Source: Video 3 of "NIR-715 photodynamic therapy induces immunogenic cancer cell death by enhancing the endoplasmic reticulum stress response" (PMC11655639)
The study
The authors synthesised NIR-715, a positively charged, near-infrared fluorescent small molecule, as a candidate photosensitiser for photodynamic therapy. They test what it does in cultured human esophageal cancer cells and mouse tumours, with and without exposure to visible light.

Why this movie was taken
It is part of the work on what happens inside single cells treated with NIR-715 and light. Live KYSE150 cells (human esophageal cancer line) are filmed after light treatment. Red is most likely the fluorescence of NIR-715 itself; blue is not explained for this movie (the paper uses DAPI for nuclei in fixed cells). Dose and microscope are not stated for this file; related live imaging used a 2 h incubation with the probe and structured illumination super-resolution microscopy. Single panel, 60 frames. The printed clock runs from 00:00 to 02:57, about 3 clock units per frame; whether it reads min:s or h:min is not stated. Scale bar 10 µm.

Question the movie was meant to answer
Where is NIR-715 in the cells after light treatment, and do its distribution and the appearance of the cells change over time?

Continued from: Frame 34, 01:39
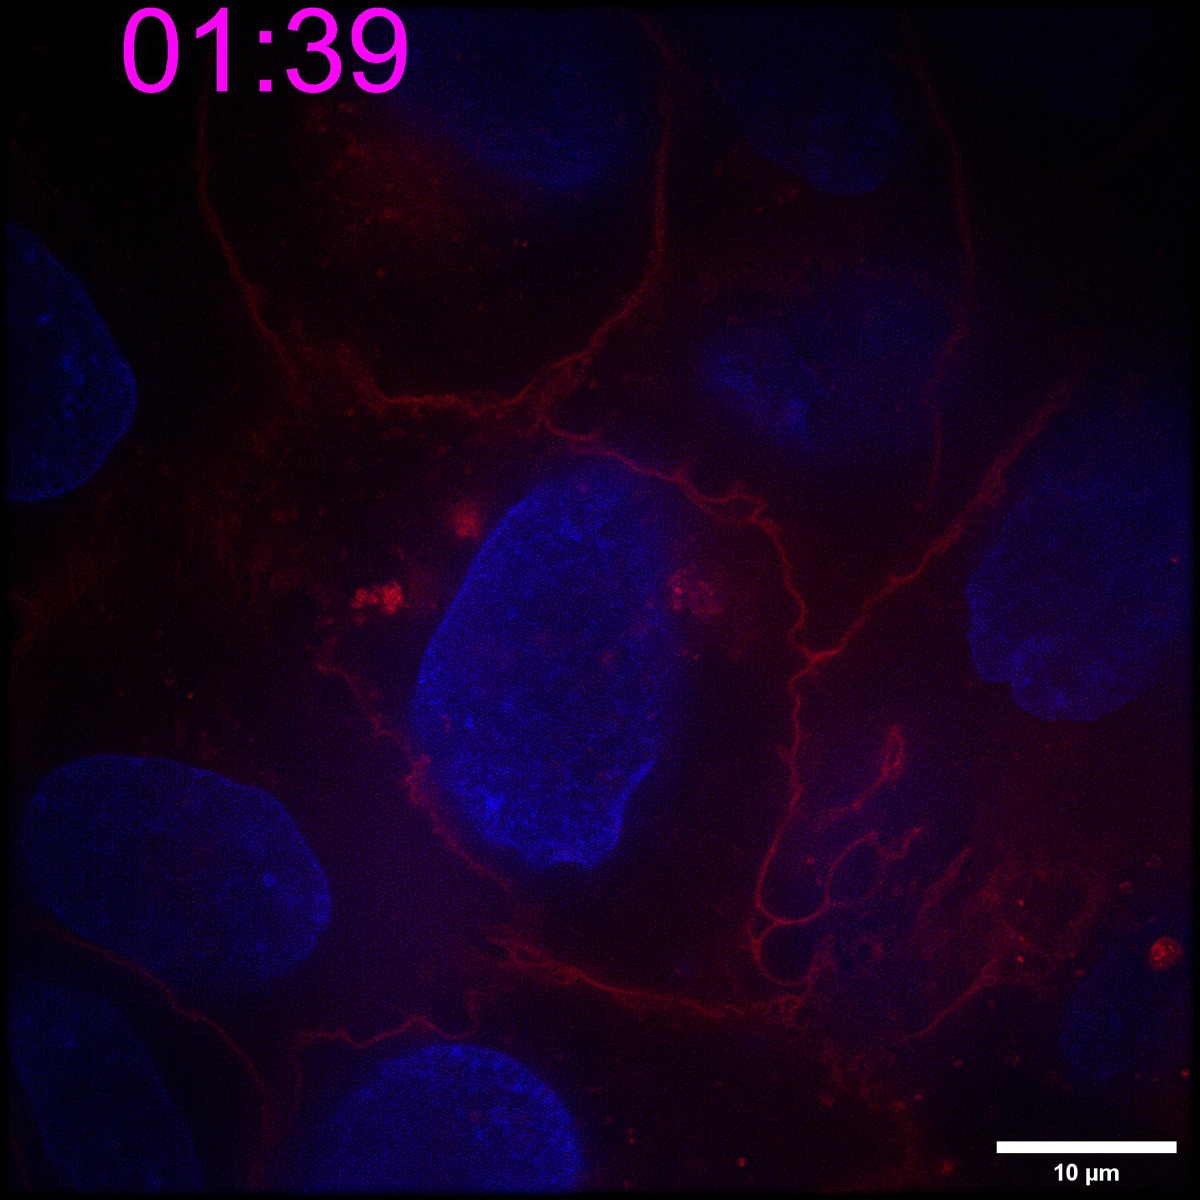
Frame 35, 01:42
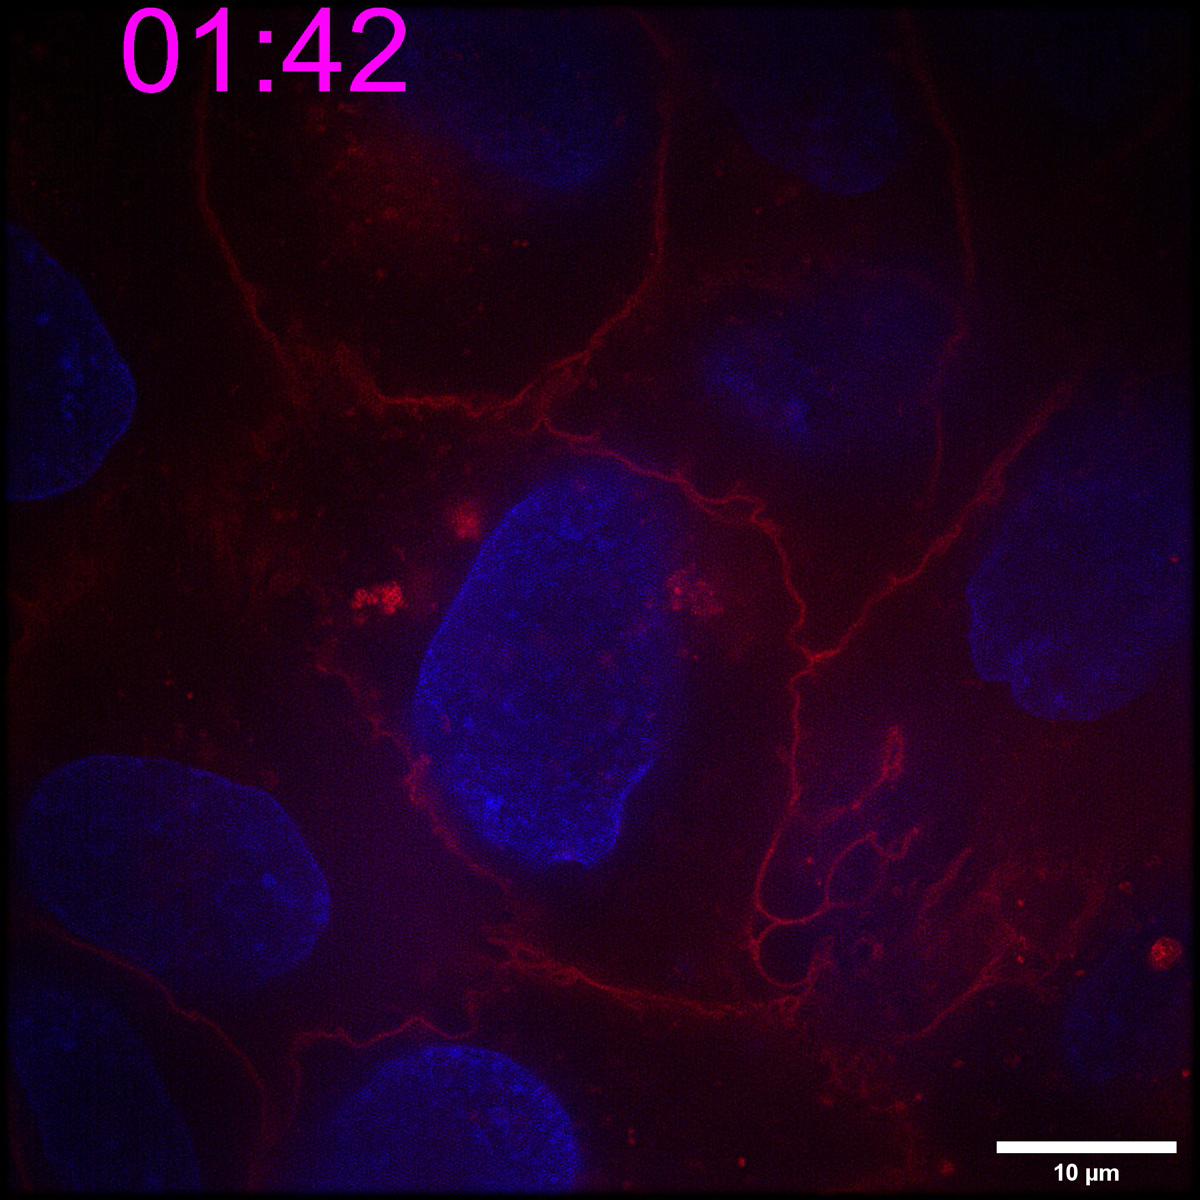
The cells hold their shape over this single clock step. The central nucleus keeps its inward fold and tip notch, and the neighbour across the three-cell junction keeps its scalloped edge, with no sign of chromatin condensing. The membrane loops below that junction remain the same arcs, so they have now kept their form through several consecutive frames. That adds slightly to the case for stable blisters or folds, although the unknown clock unit still limits it.

The one difference is a sudden rise in the NIR-715-channel background. It is not dye leaking from membranes or endolysosomes: it arrives in one frame, adds nearly the same amount over cytosol, nuclei and the darkest parts of the field, and leaves the DNA-dye channel unchanged. It is a shift in the recorded background, so the darker or brighter look of cytosol and nuclei cannot be compared across this step. NIR-715's own pattern, on borders and in perinuclear clumps, is the same before and after.

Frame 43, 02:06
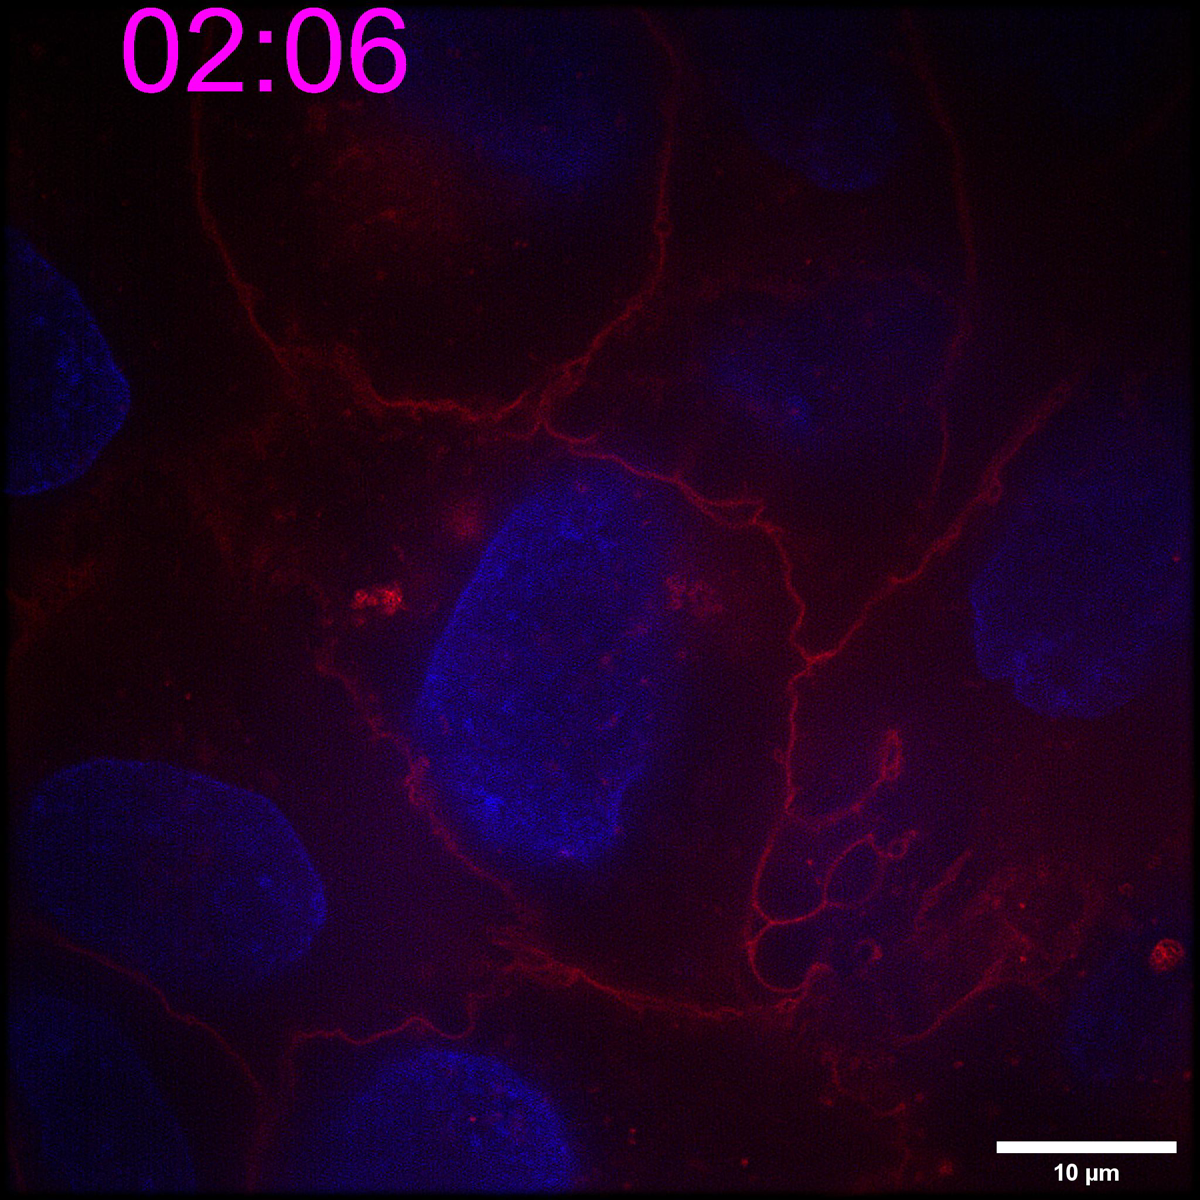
The membrane loops have settled into a lasting structure, and a new small one appears elsewhere. Below the three-cell junction the same dye-lined arcs persist through the interval, while the strand joining the border to the elongated loop becomes more continuous and a small ring beside them sharpens. On the border between the two cells beyond the central nucleus's upper end, a faint swelling opens into a dye-lined ring about 0.9 µm wide, so profiles of this kind are not confined to one contact. In other cells, blebs expand for about 10–30 s and retract over 1–2 min (PMC4632591). If the clock reads h:min, the persistence of the arcs favours stable folds or blisters; 24 seconds would not exclude ordinary blebs.

The central nucleus keeps its fold, but the dented edge softens instead of deepening. Several neighbouring nuclei narrow by a few tenths of a micrometre. Most keep or slightly lose DNA-dye brightness, but the one at the sheet's far left brightens as it narrows. A section moving through the nuclei at different heights explains the shared narrowing and the fading of the upper perinuclear clump while its neighbour stays bright; the far-left nucleus could instead be losing volume.

Small NIR-715 spots stand out more over the central nucleus, probably vesicles or membrane folds above or below it or in envelope grooves. The diffuse signal slowly falls, so dye release into the cytosol or nucleoplasm gains no support.

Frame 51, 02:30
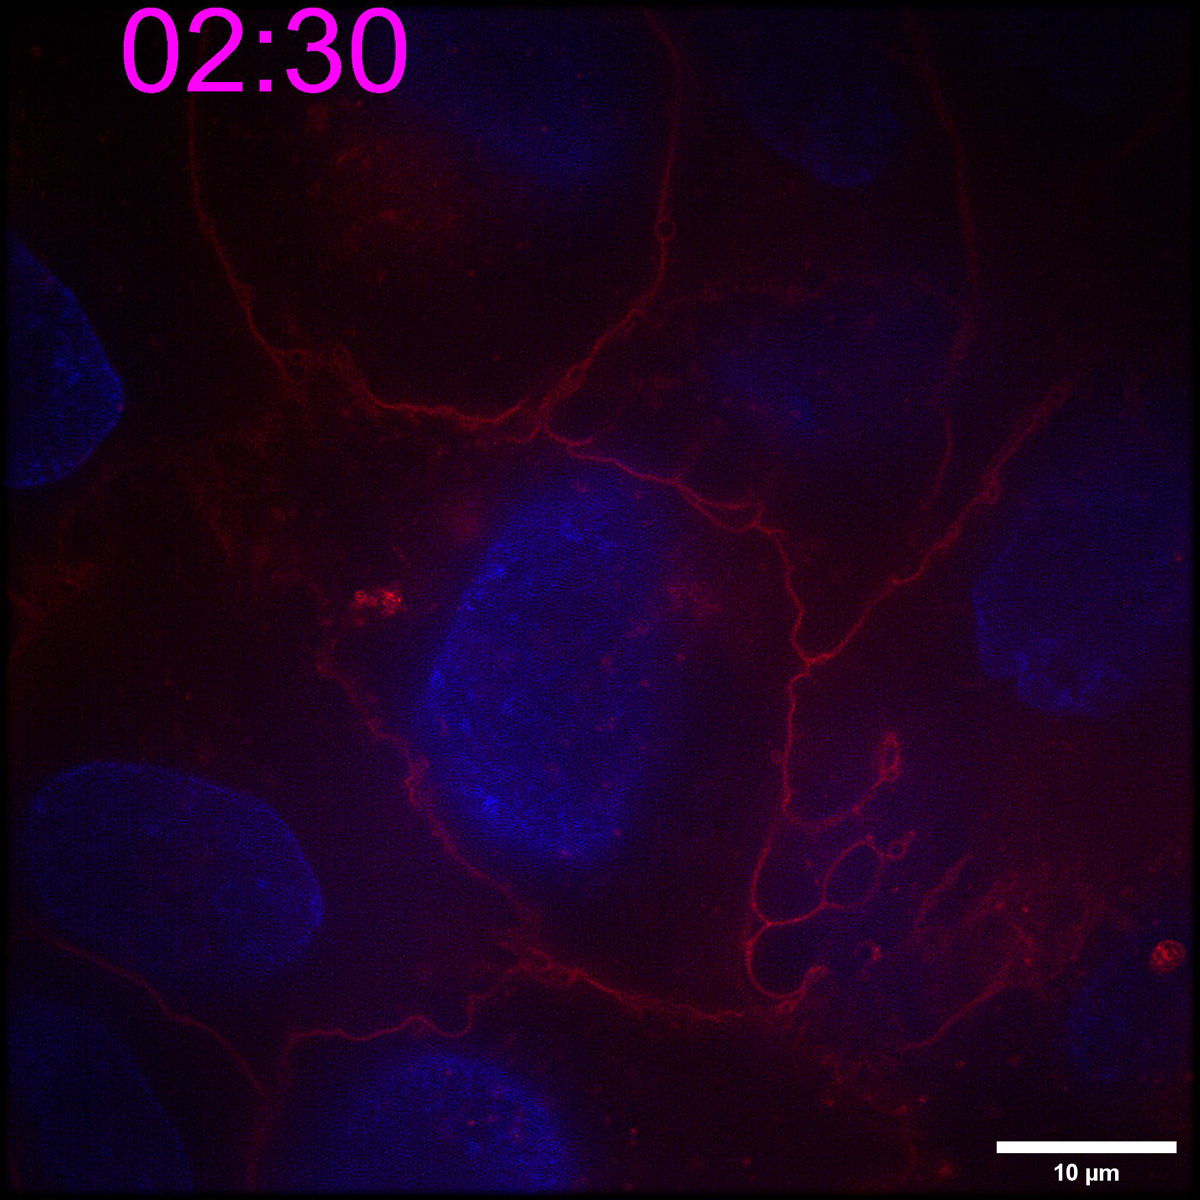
The central nucleus appears to regain a smoother outline: the dent in its lower flank becomes shallower over the first half of the interval, then blurs into a soft edge. Real relaxation of the envelope is possible, but the whole lower margin defocuses while NIR-715 spots stay visible over the nucleus, so the section has more likely moved past a local groove. My 01:36 suggestion of folding through volume loss is therefore weakened. Chromatin still shows no apoptotic clumping, although the far-left nucleus goes on narrowing and brightening.

The small vesicle-like profile on the border beyond the central nucleus's upper end keeps enlarging. Its dye-lined ring grows from about 0.9 to 1.0 µm and its dark interior clears, consistent with a bleb or a blister slowly filling between the two cells; a sphere cut nearer its equator would look the same. The larger loops keep their arrangement, again without retracting, while the once crinkled contact hugging the central nucleus runs in a smoother line.

NIR-715 remains on borders and in the bright perinuclear clump; the granular cluster becomes more diffuse, without clear nuclear accumulation.

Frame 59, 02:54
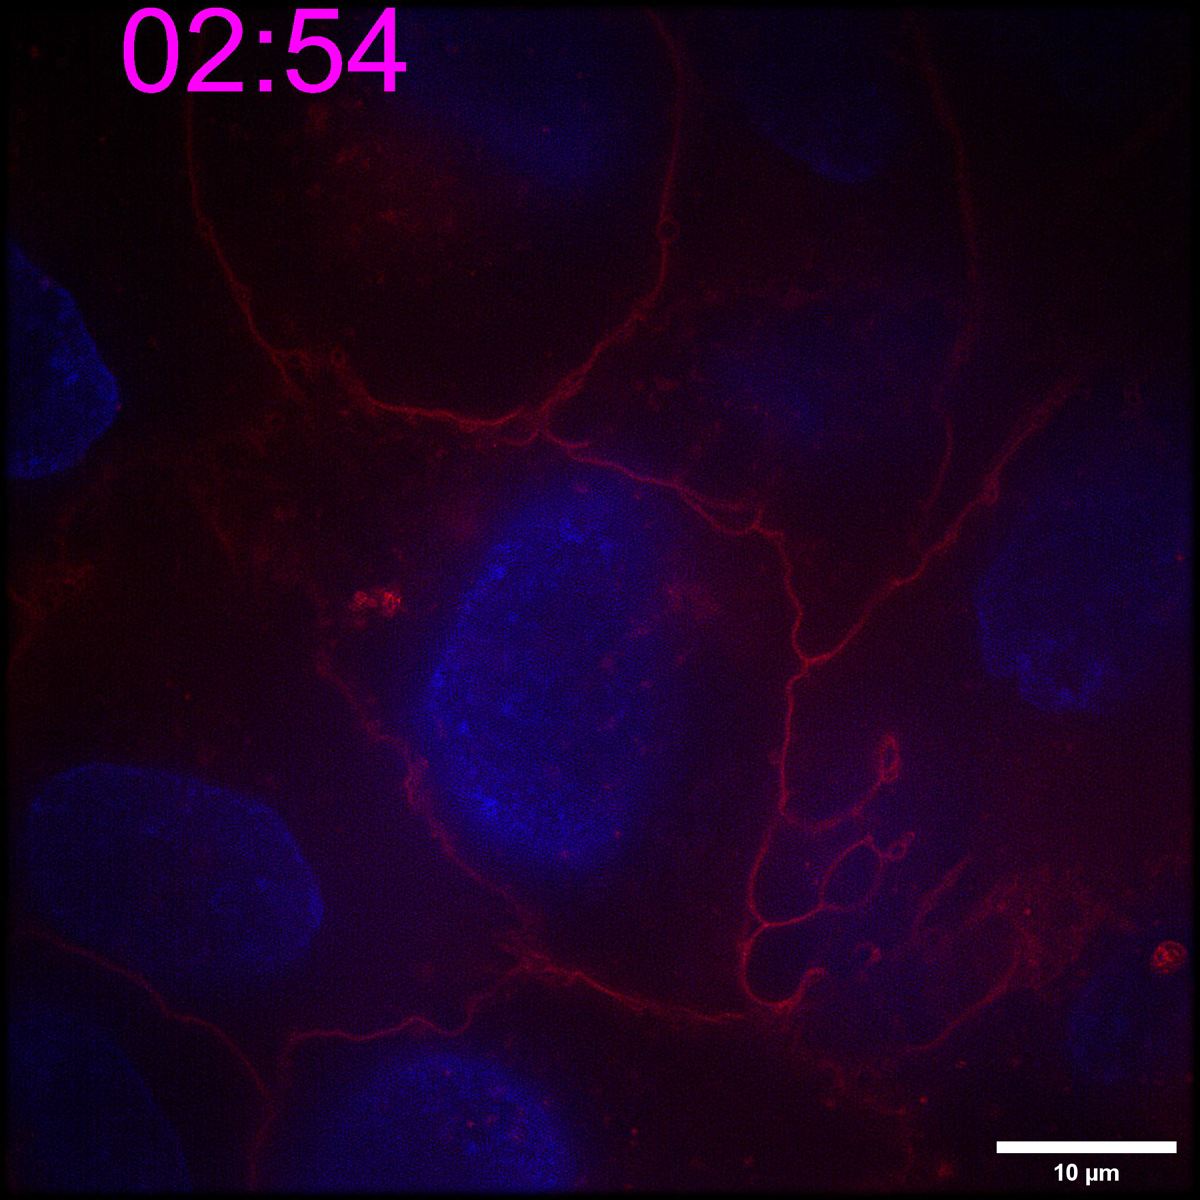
The cells end with their membranes remodelled but the sheet still joined. Below the three-cell junction the dye-lined loops keep their connections, and only the lowest arc widens, by about 0.3 µm toward the central cell. The ring on the upper border persists and reaches about 1.1 µm, so it was not a momentary bulge and has not begun to retract. This fits slowly filling blisters or stable folds better than rapidly cycling blebs, within the limits of the unknown clock unit.

The central nucleus loses more of its sharp lower margin, and the NIR-715 spots over it fade slightly. Most neighbouring nuclei keep their DNA-dye brightness, so bleaching of that dye is not the explanation for the soft edges; focal drift is. The nucleus at the sheet's far left is the exception: it narrows further and brightens again, with bright grains along its edge. Shrinkage that concentrates its chromatin would look like this, but so could a section through a brighter part of the nucleus, and it shows no fragmentation.

NIR-715 remains on plasma membranes and in the perinuclear clump, with no clear nuclear entry. The movie therefore supports persistent membrane association with local deformation. It does not demonstrate cell death, and without an unilluminated control it cannot prove that light caused the deformation.

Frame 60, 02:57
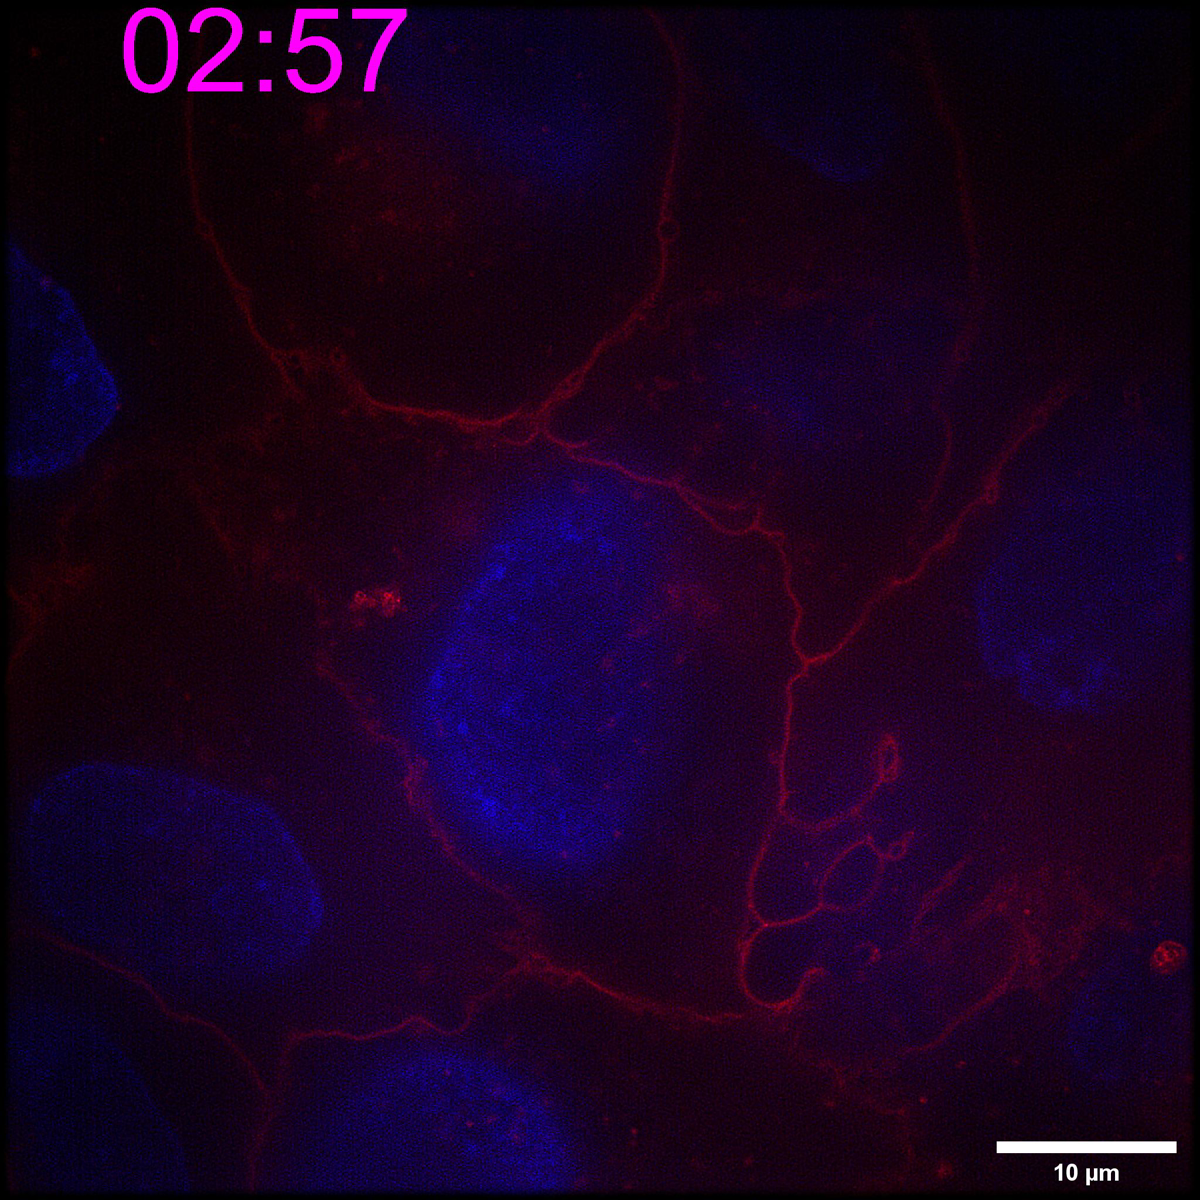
The cells do not visibly change over this last clock step. NIR-715 still outlines the plasma membranes and remains in the perinuclear clump, now a cluster of fine granules and rings. The loops below the three-cell junction keep every connection, and the ring on the upper border persists. The central nucleus keeps its soft lower margin, and the neighbour across the junction is still scalloped, with no condensed chromatin clumps in either. Small differences in nuclear grain and in the faint spots over the central nucleus are no larger than frame-to-frame noise.

This stability means the dye is still held by membranes at the end, without visible release into the cytosol or nuclei, and the sheet has not come apart. Intact nuclei do not prove the cells are alive: in another photosensitiser study, plasma membranes became permeable within 3–4 minutes of light while nuclei kept their shape (PMC2939899). Photo-oxidative loosening of the membrane from its cortex remains possible but untested here, because no permeability, lipid or cortex marker is imaged.

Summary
A cationic photosensitiser damages whatever membranes hold it when lit, because its reactive oxygen species travel only a short way. In these already illuminated KYSE150 cells, NIR-715 lines the plasma membranes and fills perinuclear clumps, probably endolysosomes, from 00:00. The borders start fairly smooth and buckle by 00:48. From 01:03 to 01:12 a foam of dye-lined loops 1–3 µm wide resolves below a three-cell junction; by 01:36 it coarsens into fewer, wider arcs as the crinkled contact beside it straightens, and the arcs persist to 02:57. A ring on another border appears by about 02:00 and grows from roughly 0.8 to 1.1 µm without retracting. Loosening of membrane from its actin cortex could explain this, but the optical section also seems to shift in height, so some loops may be existing folds or blisters brought into view. The central nucleus shows an inward fold at 01:39 that is soft and blurred by 02:30, probably through focus. Most nuclear sections shrink; the far-left nucleus also brightens. Chromatin never fragments and the sheet stays joined. The diffuse dye signal fades by roughly 40%, apart from a one-frame background jump at 01:42 that is not biological.

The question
The movie answers partly. Location is fairly clear: the dye signal, assumed to be NIR-715, sits mainly on plasma membranes and in perinuclear vesicle-like clumps from start to end, with no structured signal in nuclei and no obvious mitochondrial network. Its broad distribution persists, although some internal clumps fade and the borders come to dominate. Cell appearance changes: borders crinkle and form loops between 00:00 and 01:39, then largely stabilise while one ring goes on growing. How much is real deformation and how much focal drift remains unresolved.

The clock is probably min:s. The study's ER movie has the same 3-unit steps, and its tubules stay recognisable over 60 clock units, whereas ER networks in other cells rearrange in about 35 s (PMC11494354), so an hour would have erased the pattern. On that reading the loops last nearly two minutes, about as long as an ordinary bleb cycle (PMC4632591), and their persistence only mildly favours stable blisters. Without an unilluminated control, organelle markers or a permeability dye, the movie cannot show that light caused the changes. It does not demonstrate cell death, and intact nuclei do not exclude membrane failure.

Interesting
First, the perinuclear clumps start as solid bright masses and look granular or ring-like by 01:39–02:57, as does a round body in the cell at the far right. Endolysosomes may be swelling or losing luminal dye; bleaching or focus could mimic this. Confidence is low to moderate. LAMP1 labelling, a galectin-3 rupture reporter and z-stacks would test it.

Second, the largest membrane loops lie beside one contact, but small rings also appear on other borders. Growing rings of similar form are visible in the study's ER movie, while its ER breaks into round vesicles, and large dye-lined bulges surround cells hours after dye addition in a third movie. That makes real membrane blistering more plausible here, though those movies are not matched controls. Membrane and F-actin reporters imaged in 3D, with light-only and dye-only controls, would separate blebs, folds and intercellular blisters.

Third, nuclei differ. The far-left nucleus narrows and nearly doubles in DNA-dye brightness, as early condensation would do, while the neighbour's scalloped edge was there from the first frame and the central fold grew beside an existing notch. Confidence that any of this is light-induced is low, because a shifting section could mimic it. Lamin labelling with nuclear volumes before and after light would tell.

